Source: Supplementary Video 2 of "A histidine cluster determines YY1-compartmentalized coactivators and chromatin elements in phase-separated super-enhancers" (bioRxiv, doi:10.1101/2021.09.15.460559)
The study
The authors ask whether YY1, and coactivators it works with such as EP300, can undergo phase separation, using purified proteins in solution and human cell lines. Sequence algorithms predicted five intrinsically disordered regions (IDRs) in human EP300. Each was fused to EGFP, made in E. coli and purified.

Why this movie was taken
It is part of the basic in vitro description of one of these fragments, IDR3, from the middle region of EP300. There are no cells: green is the EGFP-tagged protein itself, and black is the surrounding solution. The standard assay buffer contained 125 mM NaCl and 10% PEG-8000 as a crowding agent; the exact conditions, protein concentration and temperature for this movie are not stated. The sample lay between slide and coverslip, and the standard assay was imaged with a ×60 objective on a DeltaVision Elite microscope. Single panel; the white arrowhead was added by the authors to mark a place of interest. Scale bar 25 µm. No clock is printed and the frame interval is not given.

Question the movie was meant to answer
How do the green bodies formed by this protein fragment behave over time?

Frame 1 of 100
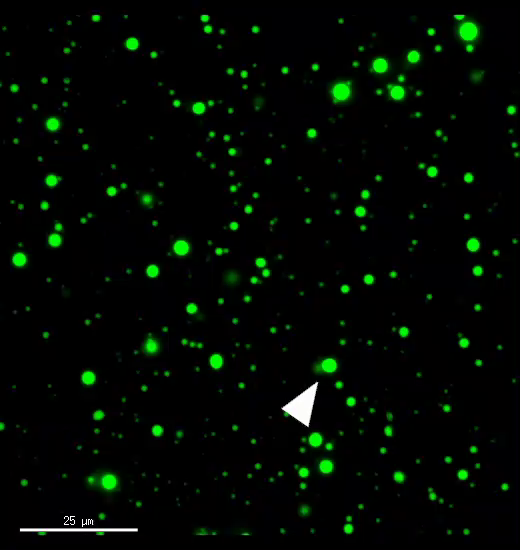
EGFP-tagged IDR3, a disordered stretch from the middle of the acetyltransferase coactivator EP300, has already separated into a protein-rich phase, seen as many bright bodies, and a dilute phase that looks almost black between them. Disordered chains like this one lack a stable fold and can hold each other through many weak, short-lived contacts. PEG, if present here as in the standard assay, would favour this by crowding the protein together. In cells, such contacts are proposed to help gather coactivators at enhancers, but this preparation tests only what the fragment can do without DNA, YY1 or the rest of EP300.

Most bodies are round, from about 1 µm or less to about 4 µm across, as expected if surface tension shapes a liquid. Roundness alone does not prove fluidity, since a droplet can harden after forming. The wide spread of sizes suggests that growth, by fusion or by uptake of protein from solution, began before filming. Blurred bodies probably float above or below the focal plane, so some may still be settling. At the arrowhead, a large droplet has a dimmer neighbour against its side, perhaps at another depth. Whether such pairs merge and round up, or stay stuck together, is the test to come.

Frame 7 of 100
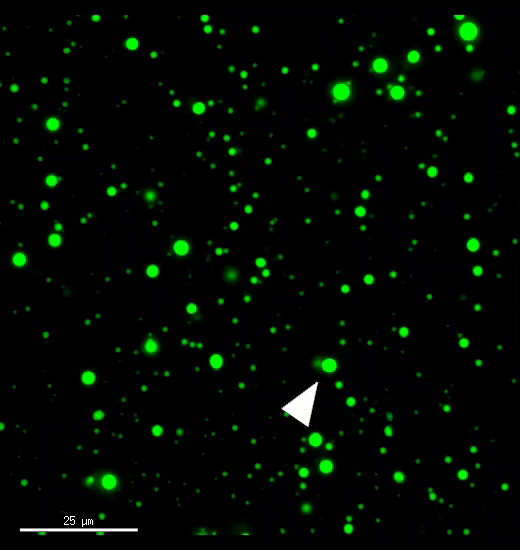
The IDR3 droplets now separate into two populations: those held in place and those still free in solution. Most sharply focused droplets, including tiny ones that should jitter strongly if suspended, keep their positions and sizes, so they have probably settled on the glass and adhered to it. The blurred droplets wander by about 1 µm or less, as expected for bodies at another depth moved by thermal collisions, perhaps with slight flow; crowding by PEG, if present, would slow them.

At the arrowhead, the dimmer droplet shifts along the side of its large neighbour without merging. This movement argues against a rigid attachment and fits two droplets overlapping at different depths, so the lack of fusion does not yet show that the protein is solid. No clear fusion or growth occurs elsewhere. Immobilised droplets seldom meet, so the mobile ones are likelier to provide the test of fluidity.

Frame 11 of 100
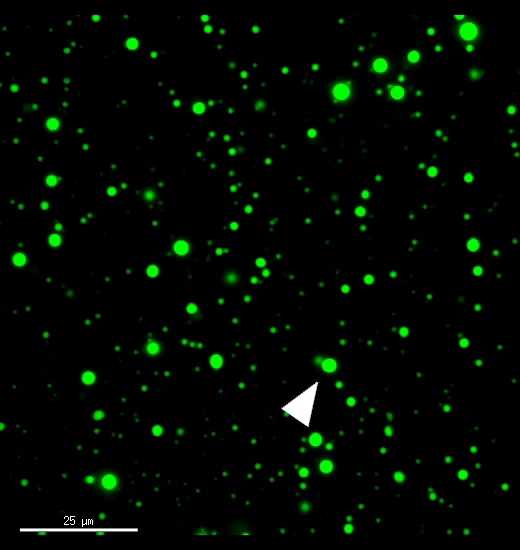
The free IDR3 droplets are still wandering in solution, and one encounter now probably ends in fusion. Low in the field, a hazy body that had slid against a small fixed droplet beside a large one loses its separate outline. The elongated pair becomes one nearly round droplet, wider than the original (about 1.8 µm against 1.3 µm). This fits liquid protein joining and being rounded by surface tension, although a droplet sliding on top of the other could look similar.

Elsewhere, blurred droplets shift by about half a micrometre or so in different directions, which fits thermal motion better than a shared flow. Size alone does not decide which are free: a hazy droplet about 3 µm wide drifts while the small ones beside it stay put. Another blurred droplet draws clear of the small sharp one it seemed to touch, so such apparent contacts need not be bonds.

The neighbour at the arrowhead becomes more compact and distinct, so it is probably moving toward the focal plane, and it stays separate from the large droplet. One sharp droplet remains oval throughout. It could be pinned to the glass, two overlapping droplets, or protein too viscous to round up quickly.

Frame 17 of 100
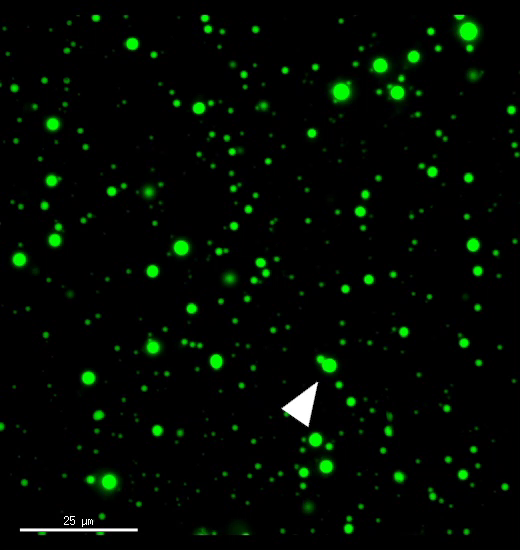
The small IDR3 droplet at the arrowhead has now reached the same depth as its large neighbour, so the two can meet surface to surface. It stays hazy for most of the interval, then turns sharp and bright in the last step, about 1.5 µm across against about 3 µm. This supports the earlier reading that it was approaching the focal plane, since so sudden a change is unlikely to be uptake of protein.

Their outlines now touch, but both keep their own curvature. They may be resting against each other, still separated by a thin film of solution, or a narrow bridge may just have formed. If the protein is liquid, surface tension should widen that bridge and pull both into one sphere.

Elsewhere, a faint body beside another fixed droplet disappears. It probably drifted out of focus, although fusion is possible, because so little added protein would barely enlarge the droplet. The other sharp droplets hold their place and size.

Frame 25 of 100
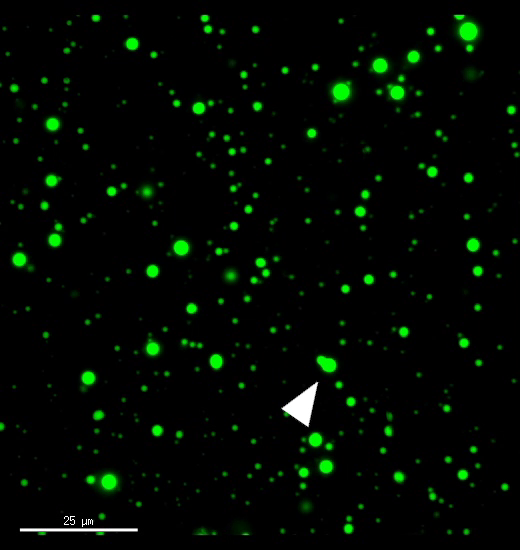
The IDR3 pair at the arrowhead has probably begun to fuse: the notch between the two droplets has filled into a broad neck, leaving one pear-shaped body. This favours the narrow bridge over a film of solution keeping them apart. In a liquid, surface tension pulls protein into the curved neck to reduce surface area, while viscosity slows it. Rounding still unfinished after several frames suggests a viscous liquid, or drag from the glass, but without the frame interval no viscosity follows. Partial overlap in depth remains possible until the pair becomes round.

A second likely fusion supports fluidity. In the upper part of the field, a hazy droplet comes into focus and shifts about 1 µm onto a small neighbour; the bump beside it disappears, leaving one round droplet. It could instead hide the neighbour. Another faint droplet sharpens beside a fixed one but stays separate, so settling nearby does not guarantee contact. Most fixed droplets are unchanged.

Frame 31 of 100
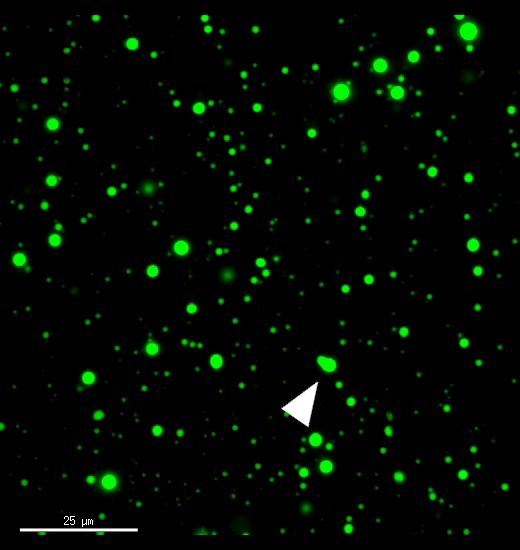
The fusing IDR3 pair at the arrowhead keeps relaxing at nearly the same pace as before: it is still pear-shaped with the smaller droplet as a distinct lobe, but the neck fills and the body shortens, its length falling from about 1.56 to 1.50 times its width. The steady change, while nearby free droplets keep wandering, supports a real connection over chance overlap in depth. Surface tension is probably pulling protein into the neck, and something slows it: high viscosity, adhesion of both lobes to the glass, or partial hardening as chains make longer-lived contacts. The smaller pair that probably merged in the upper part of the field was already round within a few frames. In other condensates, fusion time rises in proportion to droplet radius (PMC8514506), so a body less than twice as wide should not be so much slower from size alone. Local drag from the glass is one possible reason.

The fixed oval droplet is unchanged. Blurred droplets drift by less than 1 µm, and one dims as it moves farther from focus. A couple of sharp droplets shift by about 0.4 µm and stay round, so my earlier view that sharp droplets are stuck to the glass does not hold for all of them. No other clear fusion occurs.

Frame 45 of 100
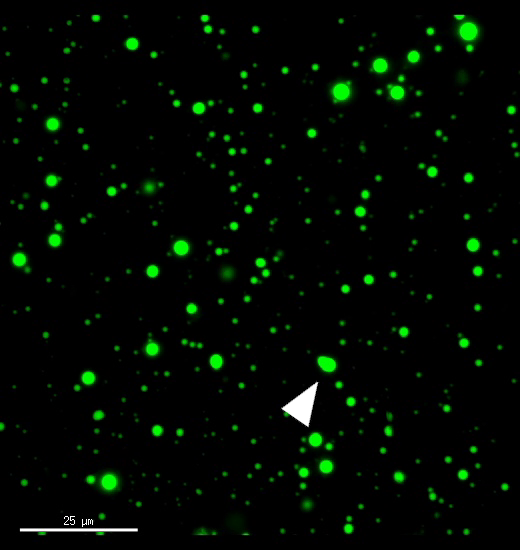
The arrowed IDR3 pair is still fusing, only slowly: the notch between its lobes fades step by step, and the pear shape becomes a smooth egg, still slightly narrower where the smaller droplet joined. Protein is probably being drawn into the neck by surface tension, which evens out the surface curvature. The continuous, gradually smoothing outline makes chance overlap in depth less likely and argues against a fully solid body. The slow pace still fits a viscous liquid, glass adhesion or partial hardening, and only complete rounding would show that the shape can relax fully.

A second probable fusion begins late in the interval. Low in the field, a small droplet arrives suddenly against a fixed droplet about 0.8 µm wide, and the two share one elongated outline that has already started to shorten.

The older oval droplet does not round at all, so it is probably pinned or much slower to relax. Small free droplets keep wandering, and a few become sharper or appear beside fixed ones without merging. Encounters, as well as slow relaxation, therefore limit how fast the droplets coarsen.

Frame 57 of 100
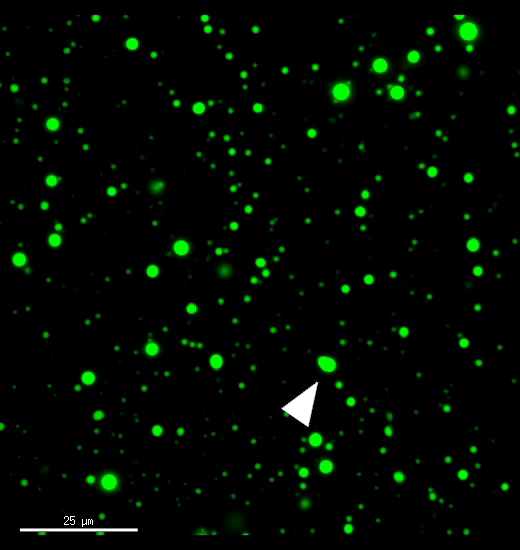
The arrowed IDR3 pair is still relaxing toward a sphere, but more slowly: the leftover narrowing on the smaller droplet's side fades a little more, leaving a plump oval about 1.3 times as long as wide. Slowing is expected even of a simple liquid, because the difference in surface curvature that drives flow shrinks as the shape rounds. This continued smoothing further favours fusion over overlap, although glass adhesion could still hold the body short of a sphere. The older oval droplet remains unchanged.

The small pair that met low in the field now finishes what the arrowed pair has not: its elongated outline shortens over about ten frames into one nearly round droplet about 1.3 µm wide, clearly larger than the droplet that was there before. This probably is liquid coalescence, and it shows IDR3 flowing quickly enough to round a small body within the movie.

Free droplets keep reaching the layer in focus. One near the top sharpens from a haze into a compact disc, probably by settling. One small sharp droplet moves about 1 µm away from its neighbour, so being in focus does not mean being stuck. A blurred droplet wanders about 1.5 µm over a small sharp one, which remains visible, so this is overlap or contact, not yet fusion.

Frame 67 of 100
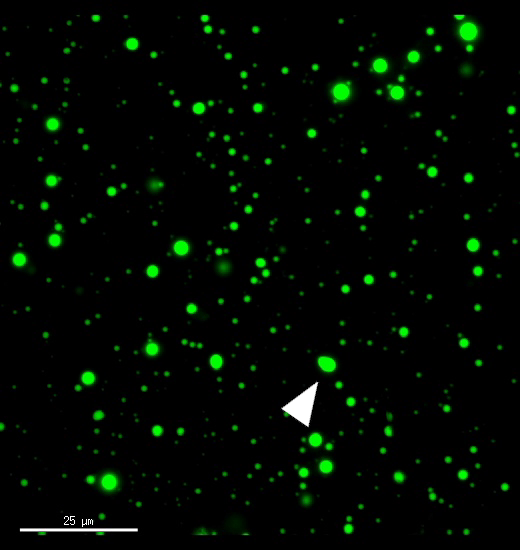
The arrowed IDR3 body has nearly stopped relaxing: it remains a plump oval, still slightly narrower where the smaller droplet joined, with little or no rounding over the interval. The weaker curvature difference left in this shape explains some slowing, but a free liquid drop should still creep toward a sphere. Either the remaining flow is too slow to resolve here, or glass adhesion or partial hardening is holding the shape. The older oval droplet is also unchanged, which fits the same limits but cannot separate them.

A small droplet to the right of the field's centre line probably fuses meanwhile. It hovers among tiny fixed spots, then moves onto one of them; the spot vanishes, and a round droplet about 1.5 µm wide is left, which then holds its place. Capture by a body already fixed to the glass would explain why its wandering stops, although it could simply have settled over the spot and hidden it.

Settling is not one-way. A small sharp droplet near the middle of the field turns faint and hazy in the last step, so it probably lifted away from the focal layer. The blurred droplet that wandered over a small sharp one shifts again by less than 1 µm, leaving the small one distinct; overlap at different depths is therefore the likelier reading.

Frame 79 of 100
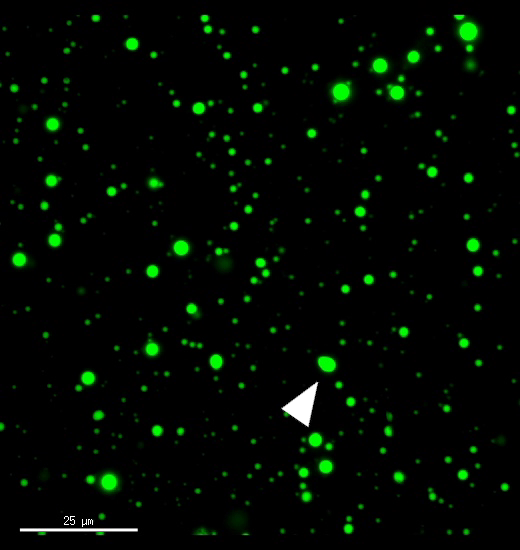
The arrowed IDR3 body is still creeping toward a sphere, but barely: over this interval its length falls only from about 1.32 to 1.30 times its width, while the older oval droplet shows no such change. So the protein has not fully set, yet relaxation has become far slower than in the first frames of the merger. A simple, free liquid drop would go on rounding at a steady fractional rate until it was a sphere; this near-stop well short of one makes glass adhesion or partial hardening more plausible.

Free droplets continue to supply new encounters. The hazy droplet that wandered over a small sharp one gradually condenses into a bright core, probably as it approaches the focal plane, and the small one persists as a bump on its side. The two may now be near enough in depth to touch, as the arrowed pair once were, but there is no sign yet that they share a surface. Low in the field, another hazy droplet becomes a compact disc beside smaller neighbours without merging, and a faint body draws closer to a fixed droplet. A larger blurred droplet instead fades, probably moving farther from focus, so exchange between depths still runs both ways.

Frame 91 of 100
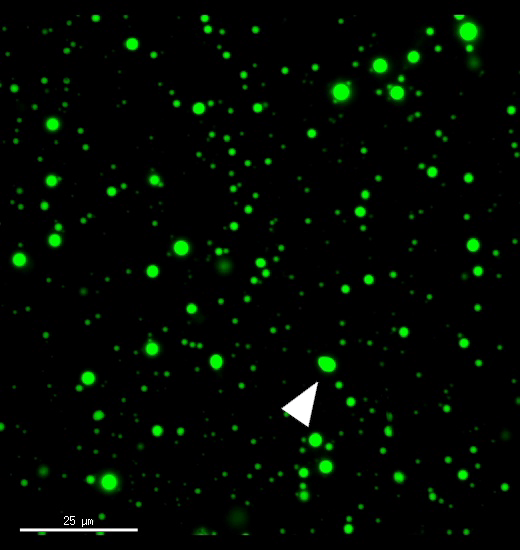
The IDR3 droplets are still exchanging between depths and meeting one another, but no new fusion is visible. The droplet with a bright core shifts about 0.6 µm along its small neighbour, which remains a separate point on its side. This relative sliding fits overlap or loose contact rather than a shared liquid bridge. The faint body that had drawn close to a fixed droplet instead backs away by less than 1 µm and fades, while the fixed droplet stays the same size, so it probably drifted deeper rather than merged.

Several other hazy droplets brighten and tighten, including one about 3 µm wide near the middle, and a small one sharpens at the edge of the field. Movement into focus, probably by settling, explains this better than protein uptake, since fixed droplets nearby do not grow.

The arrowed body and the older oval droplet keep their shapes, strengthening the case for arrest or extremely slow relaxation without identifying its cause.

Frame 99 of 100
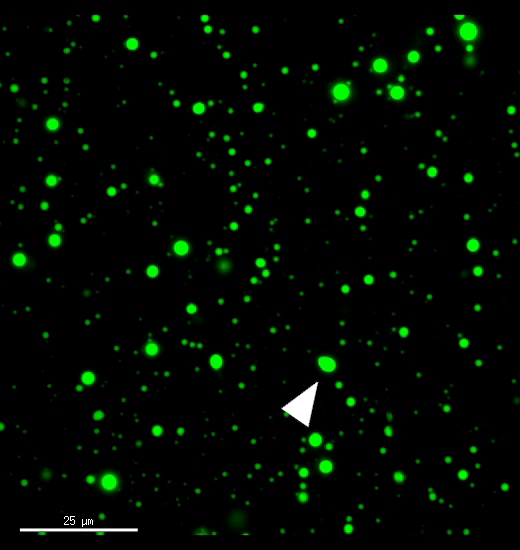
Two IDR3 droplets in the upper part of the field probably begin to fuse. A small, dim droplet about 1 µm wide, which had hovered beside a fixed neighbour about 2 µm across, becomes a bright bump on its side and then loses its own outline. The joint body is larger than the neighbour was, but not yet round: it shortens from about 1.3 to 1.15 times its width and keeps a shoulder where the small droplet joined. Contact, shared outline and shortening fit liquid coalescence, although one droplet sliding over the other could look similar.

If so, at least some of the protein still flows late in the movie, which weakens complete hardening as the reason the arrowed body and older oval droplet, both unchanged here, keep their shapes. The same neighbour seemed to absorb an even smaller droplet much earlier, just as it came into focus, and was round within a few frames. Its slower rounding now could reflect the glass it has since settled on, a larger partner, or some stiffening with age; the comparison cannot say which.

Elsewhere, several free droplets shift by about 1 µm without merging, and a faint one blurs beside a fixed droplet that does not grow, so it probably left focus.

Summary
EGFP-IDR3, a disordered stretch of EP300, forms protein-rich droplets without DNA, YY1 or cells. Its chains probably hold one another through many weak contacts, helped by PEG if present. Droplets already fill the field at frame 1, so their formation is not seen. Most sharply focused droplets keep their place and size to frame 99, probably adhering to the glass, while hazy ones wander and sometimes settle beside them.

The arrowed pair shows what can follow an encounter. The small droplet reaches the depth of its neighbour and touches it by frame 17, and the notch becomes a broad neck by frame 25. The body then shortens steadily, from about 1.65 times as long as wide at frame 17 to 1.4 at frame 45 and 1.33 at frame 57, and creeps to about 1.28 by frame 91, where it stays. Surface tension probably drives the rounding, with viscosity or adhesion resisting it. Smaller probable fusions occur around frames 5–15, 19–25, 43–53, 60–63 and 91–99. Each image is shown twice, so there are about 50 distinct time points; no frame interval is given, so absolute rates are unknown.

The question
Largely answered in kind, not in rate. The droplets persist, wander if free, and can fuse when they meet, which supports liquid-like behaviour of IDR3. Frames 17, 25, 45 and 57 show the arrowed pair changing from two touching spheres to one smooth oval, the strongest evidence. The smaller probable fusions support it, and four of them become nearly round. Overlap in depth is unlikely for the arrowed pair but harder to exclude for the smaller ones.

The limits are clear too. The arrowed body never becomes a sphere, and fusions are few among more than 200 droplets. The movie does not measure viscosity, molecular exchange or reversibility, nor show that full-length EP300 behaves this way.

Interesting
1. The arrowed body's relaxation levels off at about 1.28 times as long as wide instead of heading for a sphere, and an oval droplet present at frame 1 never rounds, while a small pair becomes round within a few frames (19–25). In other condensates fusion time scales with radius (PMC8514506), so a width difference of less than twofold should not explain this. In the companion movie of another EP300 fragment, IDR5, two fixed droplets joined by a third also stall, as a body with one flattened side. Glass adhesion is my preferred explanation, with moderate confidence; partial hardening could contribute. Passivated glass, side views and FRAP of oval and round droplets would separate these.

2. Tiny droplets persist beside large ones without visibly shrinking: tracked small and large droplets alike change apparent area by only about 3%. Protein transfer through solution (Ostwald ripening) is therefore probably slow, leaving fusion as the main visible route to growth. I am fairly sure for this recording, though it may be short. Longer timed imaging with volume measurements would test it.

3. Several hazy droplets end about 2–4 µm from their starting points in roughly the same direction, while fixed droplets stay put. This revises my early preference for purely thermal motion: weak flow probably adds to it and may promote encounters. Confidence is moderate, because few droplets can be followed. Tracking inert beads in a sealed chamber would test it.

